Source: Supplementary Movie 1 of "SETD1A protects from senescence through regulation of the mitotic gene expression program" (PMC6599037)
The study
The authors lower SETD1A in human cancer cell lines with lentiviral short hairpin RNAs and examine what this does to gene expression, cell division and long-term growth.

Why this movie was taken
It is the control for a paired movie of SETD1A knockdown cells. A549 human lung cancer cells expressing RFP-tagged histone H2B (red, marks chromatin) were infected with a control hairpin against GFP (shGFP). The grey image appears to be transmitted light, though the paper does not say so. Single panel, live confocal imaging at 20x. Filming began about 24 h after infection; the methods give one image every 5–8 min over 3 days (24–96 h after infection). The exact span of this clip is not stated, and many frames are repeats. The description mentions a clock in hr:min, but none is visible in the first and last frames, nor is a scale bar.

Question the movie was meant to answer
How do control cells and their chromatin behave over time, including during any divisions, as a reference for the knockdown cells?

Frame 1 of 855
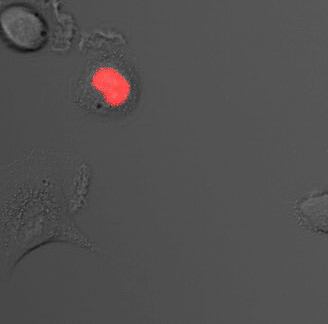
These are A549 lung carcinoma cells, epithelial in origin, growing sparsely enough to crawl freely. H2B-RFP is built into nucleosomes, so it shows chromatin directly: a smooth-edged nucleus in interphase, compact chromosomes in mitosis, two separate masses after anaphase. SETD1A methylates histone H3 at lysine 4, a mark of active promoters, and the study asks whether losing it alters gene expression and division. Here the hairpin targets GFP, which these cells should lack, so the movie gives the baseline for infected cells with SETD1A intact.

The single labelled cell is in interphase: its chromatin fills one smooth, bean-shaped nucleus with no condensed chromosomes, and its granular cytoplasm is spread on the substrate. The signal is near saturation, so finer chromatin texture, and therefore G1, S or G2, cannot be read. The nuclear notch probably faces the centrosome and Golgi, though neither is labelled. Ruffled membrane on one side suggests active actin-driven protrusion. A neighbour spreads widely, with a concave edge probably held under actomyosin tension between adhesions, while another is compact and smooth, either rounding for mitosis or weakly attached. These neighbours show no H2B-RFP, probably because they express little or none, so their chromatin state is unknown.

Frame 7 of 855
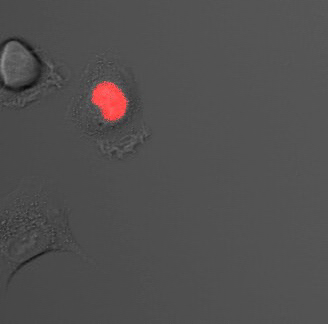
The labelled cell has reversed its polarity. Its ruffling front, which faced the compact neighbour, disappeared after that neighbour reached out and touched or nearly touched it, and a new ruffle then formed on the opposite side. This order fits contact inhibition of locomotion, in which contact typically lowers Rac-driven actin assembly locally and raises Rho-driven contraction, so protrusion restarts at a free edge. Spontaneous repolarization remains possible from a single encounter. The nucleus moved only slightly, and neighbours shifted the same way, so the relocated ruffle is better evidence of reversal than displacement.

The compact neighbour stretched toward the labelled cell, pulled back, then spread ruffled lamellae around its thick body; it is a motile, adherent cell, so my earlier suggestion of mitotic rounding or weak attachment now looks wrong. The widely spread neighbour has lost its side ruffle and drawn in.

The H2B-RFP chromatin stays one smooth, notched mass, so the labelled cell remains in interphase while its cortex reorganizes.

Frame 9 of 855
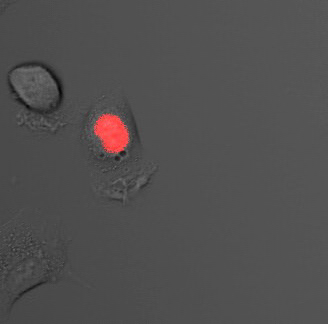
The labelled cell holds its new front for a second image and is becoming more elongated, but this is too short to show that it has settled on a lasting axis. The ruffles have folded into larger sheets slightly farther from the nucleus, while the rear and one flank have drawn in and the other flank is taut and straight, as expected if actin drives the front and actomyosin contracts behind it. All the cells shifted together, which points to field movement, so this is not fast migration.

Distinct round vacuoles now lie between nucleus and ruffles; only a faint spot was visible there before. They are probably macropinosomes, made when ruffles close over medium and move inward, a pathway reported to be very active in A549, which carries mutant KRAS [PMC8771556]. Swollen endosomes or lipid droplets remain possible, since no uptake was seen.

The compact neighbour has moved closer, its ruffles now mostly along one side. The spread cell's corner has thinned to a fibre, suggesting retraction. The nuclear notch is shallower, probably from cytoskeletal forces or rotation, but the chromatin remains in interphase.

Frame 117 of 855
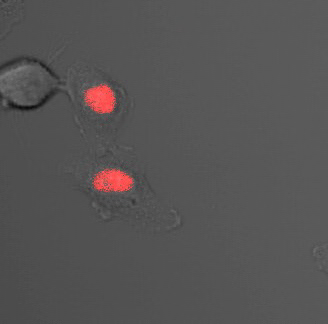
The labelled cell divides into two daughters that return to interphase, so the control hairpin did not block this division. The crawler first loses its front and ruffles briefly on the opposite side, so its polarity had not settled. It then rounds as chromatin compacts (frames 21-23), as Cdk1-driven adhesion loss and cortical tension would produce. A metaphase plate is clear at frame 25, broadens at 27, probably by tilting or at anaphase onset, and by 29 two similar masses lie in separate, blebbing daughters. The step from condensation to separation takes about four images. No lagging chromatin or micronuclei are evident.

Both daughters respread within an image or two. Their nuclei then hollow on the side away from the sister (about frames 37-63) before filling out. The hollow is where the old spindle pole lay, so centrosome and microtubule forces may dent the nucleus while it regrows.

The sisters stay pressed together, then move apart, with thin processes across the gap; final abscission cannot be resolved. Their ruffles keep changing sides, and one now extends a long lamella away from its sister. The compact neighbour stays motile and undivided, repeatedly touching the other daughter.

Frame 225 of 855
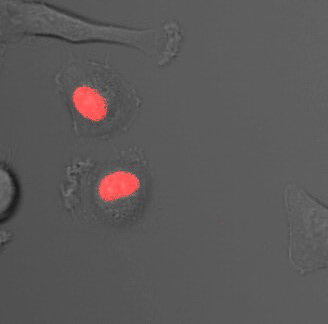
Both daughters remain in interphase and keep growing, but neither holds a front long enough to travel far. Ruffles form, fade and reappear on other sides, so Rac-driven actin assembly probably keeps relocating without settling into one axis. The lower daughter loses the lamella facing away from its sister and spreads into a disc. The upper daughter then advances toward it, and the lower one's facing edge turns concave; later the lower ruffles into the space between them, then on other sides. Contact may redirect protrusion, but not always away from other cells.

Round vacuoles sit just behind that ruffle, supporting macropinocytosis, though uptake is unseen.

An unlabelled neighbour touching the upper daughter rounds up, leaves a tether, shows a plate-like line across its middle and becomes two rounded cells (about frames 211-215). One quickly respreads into the elongated, ruffle-fronted cell now passing the upper daughter, so division is not confined to the labelled family. A bright H2B-RFP nucleus also appears briefly at the field's edge, so other labelled cells exist.

No bridge is now visible between the labelled sisters, so abscission has probably finished. Their nuclei have enlarged by about a third since the last note, consistent with interphase growth or flattening.

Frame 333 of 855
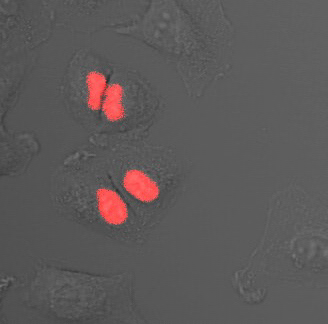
Both daughters now divide, making four cells in two sister pairs, so control-hairpin cells complete a whole further cycle, including replication and chromosome segregation. Their nuclei first grew to roughly twice their area soon after birth, consistent with S- and G2-phase growth plus flattening. The lower cell lost its ruffles, compacted its chromatin and held a metaphase plate (frames 303-305), then split into two blebbing daughters at 307. The upper cell followed the same course two images later, with a plate at 307-309 and two daughters at 311. Mid-anaphase fell between images.

The divisions fell close together, as often seen in sisters that inherit similar levels of cell-cycle regulators. Each mitosis took only about three or four images from condensation to separation, so no checkpoint delay is apparent.

All four cells respread, with no obvious micronuclei or chromatin bridges. The upper pair's nuclei lengthen and move back against their shared border, and the right one hollows on the side away from its sister, as the founder's daughters did. Centrosome and microtubule forces in early G1 may again be responsible, though cortical pressure could also bend them. The sisters still adjoin, so abscission is unresolved.

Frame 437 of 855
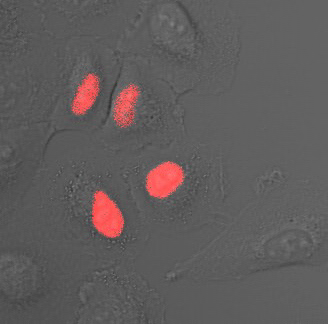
All four granddaughters stay in interphase, and the control cells are turning from scattered crawlers into a crowded patch. The lower sisters separate their nuclei as one ruffles and spreads away from the other. Its nucleus turns markedly, then becomes broader and rounder, probably as dynein, microtubules and actomyosin reposition it in the changing cell. Both lower nuclei enlarge, consistent with growth or flattening. Granules gather around them, probably endosomes, lysosomes or lipid droplets.

The upper nuclei remain narrow and stay beside their shared border until late, when they move apart while the border persists. One loses its waist and the other stays bent, so cytoskeletal or contact pressure may matter more than the small lag in division time. Their H2B-RFP becomes weaker and speckled, probably pixel noise rather than chromatin clumping. Because their cousins stay near saturation, uniform bleaching is unlikely; flattening, local focus or lower reporter content could explain it.

Unlabelled neighbours move in, narrowing the open space and touching or nearly touching the upper pair.

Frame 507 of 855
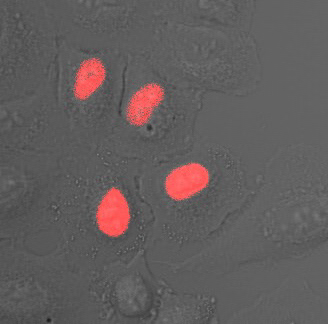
The four labelled cells remain in interphase while unlabelled neighbours divide, again showing that proliferation in this control field is not confined to the H2B-RFP lineage. A spread cell above the upper pair rounds up with a sharp edge, shows a plate-like line across its middle and becomes two rounded cells within a few images; they flatten quickly, one behind a ruffled front. A cell below the lower pair later rounds and is replaced by two rounded, blebbing cells that begin respreading. Both sequences fit mitosis and cytokinesis, though without labelled chromatin its segregation is unseen.

The upper nuclei broaden, and their H2B-RFP fills in after the right one first dims. Bleaching or a fixed low reporter content therefore explains the earlier speckling less well; focus, or histone accumulating during growth, fits better. The right nucleus stays indented beside granular cytoplasm and a vacuole, probably its centrosome–Golgi region.

The right lower nucleus elongates. Granules in its sister scatter outward from a perinuclear cluster, perhaps along microtubules. The tapered neighbour loses its tail, broadens and forms a border with the right lower cell, as the patch closes its gaps.

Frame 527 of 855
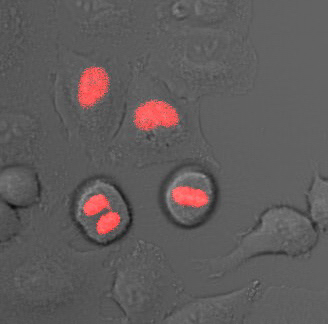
Both lower cells enter mitosis almost together, and this time chromosome separation inside a still-rounded cell, missed in earlier rounds, is caught. Their granular sheets first pull in as the chromatin compacts, the left mass becoming notched, probably in prophase or prometaphase. Both then round and align their chromosomes in metaphase plates. The left cell reaches anaphase: two similar masses part at right angles to its former plate, as expected once the spindle checkpoint is satisfied and APC/C triggers cohesin cleavage. A faint extension between them may be trailing chromosome arms, not clearly a bridge. Its sister remains in metaphase, a modest lag.

The upper pair stays in interphase, fitting its slightly later birth. The right nucleus rotates while its notch stays against granular cytoplasm, strengthening the centrosome–Golgi interpretation.

Two unlabelled neighbours also round and appear to divide. The tapered one leaves a tethered fragment, and a respreading daughter later extends into that area, perhaps guided by retraction fibres.

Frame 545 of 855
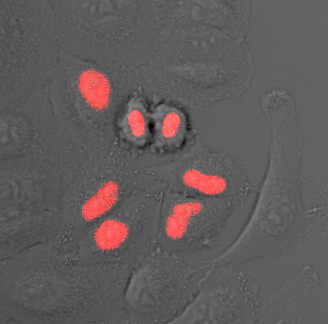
Control cells complete two divisions and start a third, showing mitosis through to exit. The lower right cell leaves metaphase and pinches into a dumbbell, as expected of an actomyosin ring. Its left counterpart, further ahead, blebs at the cortex, probably as contractile pressure detaches membrane. Its two masses separate cleanly, so the faint extension was probably trailing arms. All four daughters then flatten quickly and their nuclei enlarge, with no obvious micronuclei.

The lower nucleus of the right pair reforms as an oval and bends only after respreading, its hollow facing away from its sister, where the old spindle pole lay. Centrosome and microtubule forces in early G1 may therefore be shaping it.

The upper right cell then draws in its edges, aligns a plate while still angular, and cleaves across that plane, blebbing. Its sister stays in interphase, so sisters can drift out of step.

The tapered unlabelled neighbour's ruffle toward the respreading daughters fades and a new front extends elsewhere, again resembling contact inhibition.

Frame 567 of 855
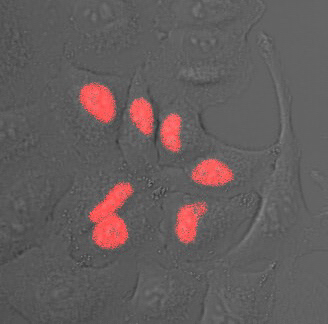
The newest daughters leave mitosis quickly, bringing the labelled family to seven interphase cells. Their blebs disappear first, probably as ERM proteins re-anchor membrane to a relaxing cortex; the left daughter flattens before the right, then both spread against a straight shared border. Their chromatin enlarges without obvious micronuclei. The right nucleus becomes a smooth oval, then hollows on the side away from its sister, beside granular cytoplasm. This repeats the earlier sequence and supports centrosome and microtubule forces shaping early G1 nuclei.

In the lower right pair, the upper daughter reaches the tapered neighbour and keeps contact, while its waisted nucleus broadens to an oval; its sister stays bent, so this remodelling varies. The upper daughter's free edge arcs tautly between contacts. The tapered neighbour's ruffled front thins to a narrow process.

The lower left nuclei now touch or overlap, with no clear border between them. Overlapping sisters are likely, but failed cytokinesis cannot be excluded. The upper left cell has still not divided again.

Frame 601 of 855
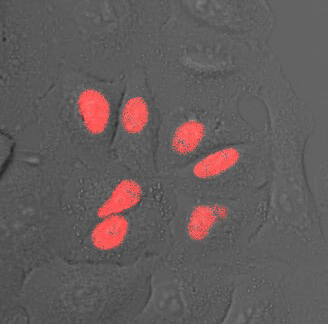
The control family stays at seven interphase cells, and its newest members finish reshaping after mitosis as the patch seals its gap. The right cell of the newest pair spreads into the open space while its nucleus moves away from its sister, toward granular cytoplasm, and its hollow fills to an oval. That early G1 dent was therefore temporary, as expected if the nucleus grows while centrosomal or cytoskeletal forces ease. The taut arc is replaced by a closer-fitting border and the gap shrinks to a small oval, probably through lamellar crawling, though an actomyosin purse-string may help. The tapered neighbour broadens and briefly ruffles outward, toward free space.

Crowding probably also shapes nuclei: the upper cell of the lower right pair stretches its nucleus parallel to its new border. Its sister's stays bent, with a persistently faint lobe that is probably thinner or out of focus.

The lower left nuclei draw slightly apart, with a dark line between them, making failed cytokinesis less likely but not excluded. The upper left cell remains undivided.

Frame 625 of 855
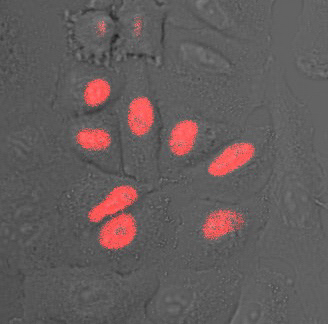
The upper left cell finally divides, so all four granddaughters have now completed this round and the labelled family reaches eight. Its delay was therefore a longer interphase than its sister's, not arrest. Its edges draw in as the chromatin rounds up and compacts. It then aligns a metaphase plate, and two bar-shaped masses end up in rounded daughters stacked along the border with the upper right cell. Both flatten quickly and their nuclei enlarge, with no obvious bridge or micronuclei.

A spread neighbour above, previously without visible H2B-RFP, also rounds up and reveals a small, faint chromosome plate, then two faint masses in adjoining, blebbing daughters. Condensation probably concentrated weak reporter above the display threshold, so some "unlabelled" cells express H2B-RFP; cell rounding bringing chromatin into focus may contribute.

The bent lower right nucleus fills toward an oval, suggesting its early G1 shape also relaxes, only later. The patch's last gap nearly closes. The lower left pair still shows no clear border.

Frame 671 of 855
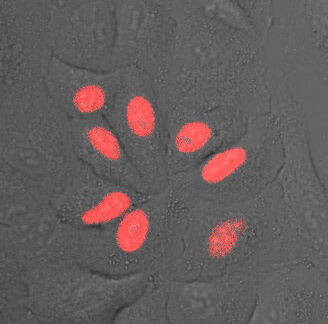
All eight labelled cells stay in interphase, and the newest pair completes its return to the flat layer. Its lower daughter's bar of chromatin becomes briefly triangular, then an oval that turns to lie along the border with the upper right pair, while its sister rounds out and spreads a sheet with a concave upper edge. The quick reshaping fits nuclear growth under microtubule and cortical forces; crowding probably sets the later alignment.

The faintly labelled neighbours above also flatten, and their H2B-RFP drops below detection as their chromatin presumably decondenses, supporting mitotic concentration of weak reporter.

The lower left nuclei first stay pressed together, touching or overlapping, and draw apart only late in the interval, when a curved edge appears beside the upper one. Overlapping sisters now fit better than failed cytokinesis. A persistent low-signal spot in the lower nucleus is probably a nucleolus, which contains little H2B.

The lower right nucleus turns and becomes more speckled, probably through focus or flattening. Below the patch, a spread unlabelled cell draws in one edge; it has not visibly rounded for division.

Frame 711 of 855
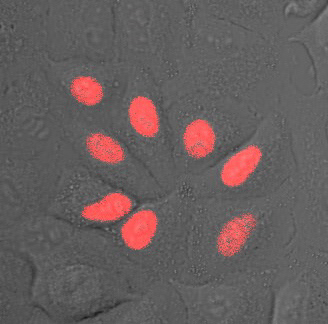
All eight labelled cells stay in interphase, and the work now is repositioning nuclei within a nearly continuous sheet. The right nucleus of the upper right pair turns steadily from oblique to upright. Its low-signal patch, probably a nucleolus, moves from the side to the bottom in the same sense, so the nucleus itself probably rotates rather than merely changing outline, likely driven by dynein on microtubules or by actin coupling through LINC complexes.

The newest sisters' nuclei move apart as their cells spread; the lower one also turns across its cell and becomes speckled, probably through flattening or focus. The lower left nuclei remain close, but a clearer border between their cells further disfavours failed cytokinesis.

Cell borders converge near a persistent granule cluster, with no obvious gap left there. Below the patch, the unlabelled cell has pulled in further and thickened around a large, visible nucleus. It may be preparing for mitosis, but it remains angular, so simple retraction is equally possible.

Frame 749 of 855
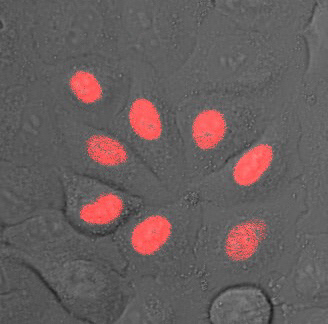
The lower left sisters now separate into clearly distinct cells. The upper one draws in its sheet and thickens into a teardrop with a sharply defined, granular body, while its nucleus becomes notched and moves away from its sister's. Two separately bounded bodies make failed cytokinesis very unlikely. This resembles the retraction and notching that preceded mitosis in the last generation, at a roughly similar interval since birth, so it may be entering prophase. Its chromatin has not clearly condensed, however, and actomyosin contraction alone could explain the change. Its sister stays flat; all eight labelled cells remain in interphase.

Unlabelled cells keep dividing despite crowding: one beside the lower right cell rounds, is replaced by two adjoining round cells, then respreads; another, below, rounds abruptly by the end. The angular cell pulls in further without rounding, favouring retraction over mitosis for now.

The upper right nucleus keeps its low-signal patch near the bottom, so its rotation has largely stopped. The lower right nucleus develops a faint indented lobe, through reshaping or focus.

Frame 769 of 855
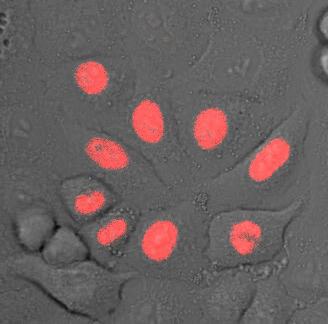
The upper lower-left cell divides, taking the labelled family to nine and confirming that its earlier retraction and notching led into mitosis. It rounds around an irregular, indented chromatin mass, probably prometaphase, then holds a metaphase plate before cleaving across it into two blebbing daughters with similar chromatin. Both flatten quickly, with no obvious bridge or micronuclei. The upper daughter's nucleus hollows on the side away from its sister, repeating the early G1 dent. Because this cell divided alone, failed cytokinesis at its birth is now effectively excluded; its sister stays flat in interphase, its nucleus turning.

The lower right cell then abruptly pulls in its edges, leaving a tail toward a neighbour, while its chromatin becomes smaller, more compact and uneven. It is probably entering prophase or prometaphase, though it remains angular.

Two unlabelled neighbours also appear to divide: the rounded one below blebs, splits and respreads, and one to the left rounds and becomes two. The angular cell stays spread, so retraction still fits it better.

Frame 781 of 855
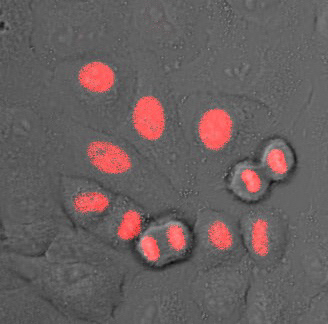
The lower branch of the control family now completes its next round: three more cells go through mitosis in quick succession, leaving twelve separate chromatin masses. The lower right cell confirms its mitotic entry by aligning a metaphase plate, separating its chromatin and respreading. Its sister and the last lower left cell then compact their chromatin into notched masses and enter mitosis almost together. The sister's plate is briefly ragged, with a small projection, but looks tidier before anaphase; the checkpoint probably waits for late-attaching chromosomes. The lower left cell is still cleaving, so its daughters are not yet fully separate.

The sister kept its elongated shape and divided along that axis, as expected if cortical dynein aligns the spindle with cell shape. No obvious bridges or micronuclei appear.

The upper branch's four cells stay in interphase, consistent with their later births and inherited cycle timing. In the previous newest pair, the upper nucleus's hollow grows shallower while the lower nucleus turns and moves away from its sister, again fitting transient early G1 reshaping.

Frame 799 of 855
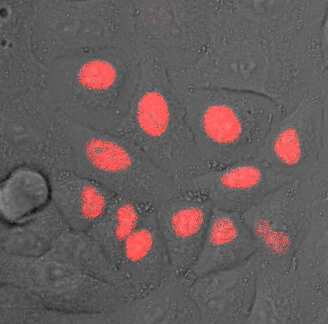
The three late divisions now run through to exit, giving twelve labelled cells, all in interphase and without obvious micronuclei or chromatin bridges. The last lower left cell finishes cleaving, and its daughters respread with a clear border between them. One daughter's nucleus comes to touch its cousin's, which narrows at the waist. Crowding or cell overlap is likelier than fusion, since the two are not sisters.

Respreading is fast, while nuclear reshaping continues afterwards. In the right pair, the lower daughter sends out a tapered sheet; its nucleus then turns and lengthens along that axis, as expected if microtubules and actin couple nucleus to cell shape. The far-right nucleus instead goes from bar to bent and speckled as its cell spreads outward. Its dimmer H2B-RFP probably reflects decondensation, flattening or focus, rather than histone loss.

An unlabelled cell at the left draws in and rounds abruptly, probably entering mitosis. The upper branch still has not entered its next mitosis.

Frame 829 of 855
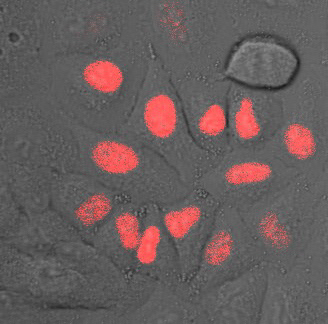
The upper branch now starts its next round, taking the labelled family to thirteen. The right cell of its older pair divides while the later-born pair and its own sister stay in interphase, fitting timing that follows birth order but with sister variation. Its ruffled margin draws in before its chromatin compacts into a bent mass, probably prometaphase. The cell then rounds around a metaphase plate, separates its chromosomes and splits across the plate into two similar daughters, with no obvious bridge or micronuclei. They flatten quickly against a straight border, while the right nucleus stays hollowed away from its sister, another early G1 dent.

A lower-branch nucleus becomes triangular as its cell narrows between neighbours. So soon after birth, cytoskeletal and contact forces fit better than prophase.

The unlabelled cell that rounded at the left becomes two adjoining rounded cells, which flatten within a few images, so it divided; another rounds above the new daughters. Two faint interphase nuclei become clearer at the top, through reporter accumulation or focus, so mitotic condensation is not required to reveal weak H2B-RFP.

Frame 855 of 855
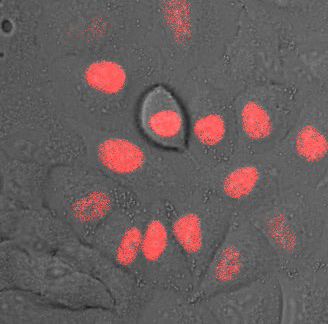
The control family is still cycling as the movie ends: thirteen labelled cells, twelve in interphase and one in mitosis. The sister of the upper cell that just divided stays tapered until late, then rounds abruptly, leaving thin retraction fibres at its tips. Its chromatin notches and condenses into an oblique metaphase bar for two images, then appears as a shorter, broader mass. Early anaphase is a good fit, because the upper left cell's plate shortened and broadened almost identically one image before its daughters parted; a tilted plate would look similar. The masses are not resolved, so its outcome is unseen. The later-born upper pair has not entered mitosis, so birth order still predicts timing.

The newest daughters' right nucleus fills its early G1 hollow, again showing that the dent is temporary. The triangular nucleus below becomes smoother without condensing, weighing further against prophase, and the touching cousin nuclei part, effectively excluding fusion. The rounded unlabelled cell becomes two adjoining cells that quickly flatten. With SETD1A presumably intact, the lineage thus completes three rounds, and five of its eight cells finish a fourth, without visible segregation errors.

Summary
A549 cells crawl by alternating actin-driven protrusion with contractile retraction. To divide, they round up, compact and align their chromosomes, separate them, cleave, then respread as chromatin decondenses. Times are frame numbers because no clock is shown. Every second frame is a new image, so the methods' 5–8 min interval gives only rough durations.

The tracked H2B-RFP founder crawled and reversed its front (frames 1–15), then divided at frames 21–29. Its daughters divided at 299–311, giving four cells. Three of these divided between 521 and 545 and the last at 609–617, giving eight. The lower branch's four cells divided between 751 and 783, and one upper-branch cell at 809–817. The movie ends with thirteen labelled cells, one in mitosis.

Unlabelled or weakly labelled neighbours also divided, from about frame 211 onward, and scattered crawlers became a nearly continuous sheet. Early G1 nuclei were often barred or bent, then rounded or elongated as cells spread. Mitosis continued despite crowding.

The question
The movie answers this clearly for one family, but only partly as a population reference. shGFP-infected cells completed three rounds and most of a fourth. Metaphase plates and paired daughters were seen in every round. Each completed mitosis took about two to five images from visible condensation to chromatin separation, roughly 10–40 min. Division-to-division intervals spanned about 110–153 images, roughly 9–20 h. No lasting bridge, micronucleus, failed cytokinesis or prolonged arrest was evident, although a faint extension (frame 527) and a ragged plate with a projection (frame 777) appeared transiently. The final mitosis is unresolved.

The paired knockdown movie shows what such failure looks like: after one cleavage attempt, chromatin divides very unequally, a strand joins the two masses, and they end as a touching, lobed cluster. No control division did this.

One founder, near-saturated chromatin and coarse sampling of anaphase limit sensitivity to small defects. SETD1A is not measured here.

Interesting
1. Several newborn nuclei hollow on the side away from their sister, then fill, in every generation (frames 37–75, 319–347, 535–625, 769–781, 819–855). Centrosomes and microtubules may press on the nucleus while it regrows. I am confident of the pattern, moderately of the cause. Image centrosomes and lamin, then briefly depolymerise microtubules or inhibit dynein after anaphase.

2. Division timing follows ancestry: lower cousins divide close together and before the upper branch, yet the upper sisters diverge in the third round, taking about 116 and 153 images. Cycle lengths correlate even between second cousins in other human cancer cells [PMC7018508], and p21 levels and G1 length correlate between sisters elsewhere [PMC5364389]. Inheritance is plausible, with local crowding adding variation, but one family makes it tentative. Track many lineages with CDK2 and p21 reporters.

3. Round vacuoles repeatedly appear behind ruffles (frames 9 and 207, for example). They may be macropinosomes; high macropinocytosis is reported in A549 [PMC8771556], but uptake was not seen here and lipid droplets remain possible. My confidence is low to moderate. Test uptake of fluorescent 70 kDa dextran with and without EIPA, alongside a lipid dye.

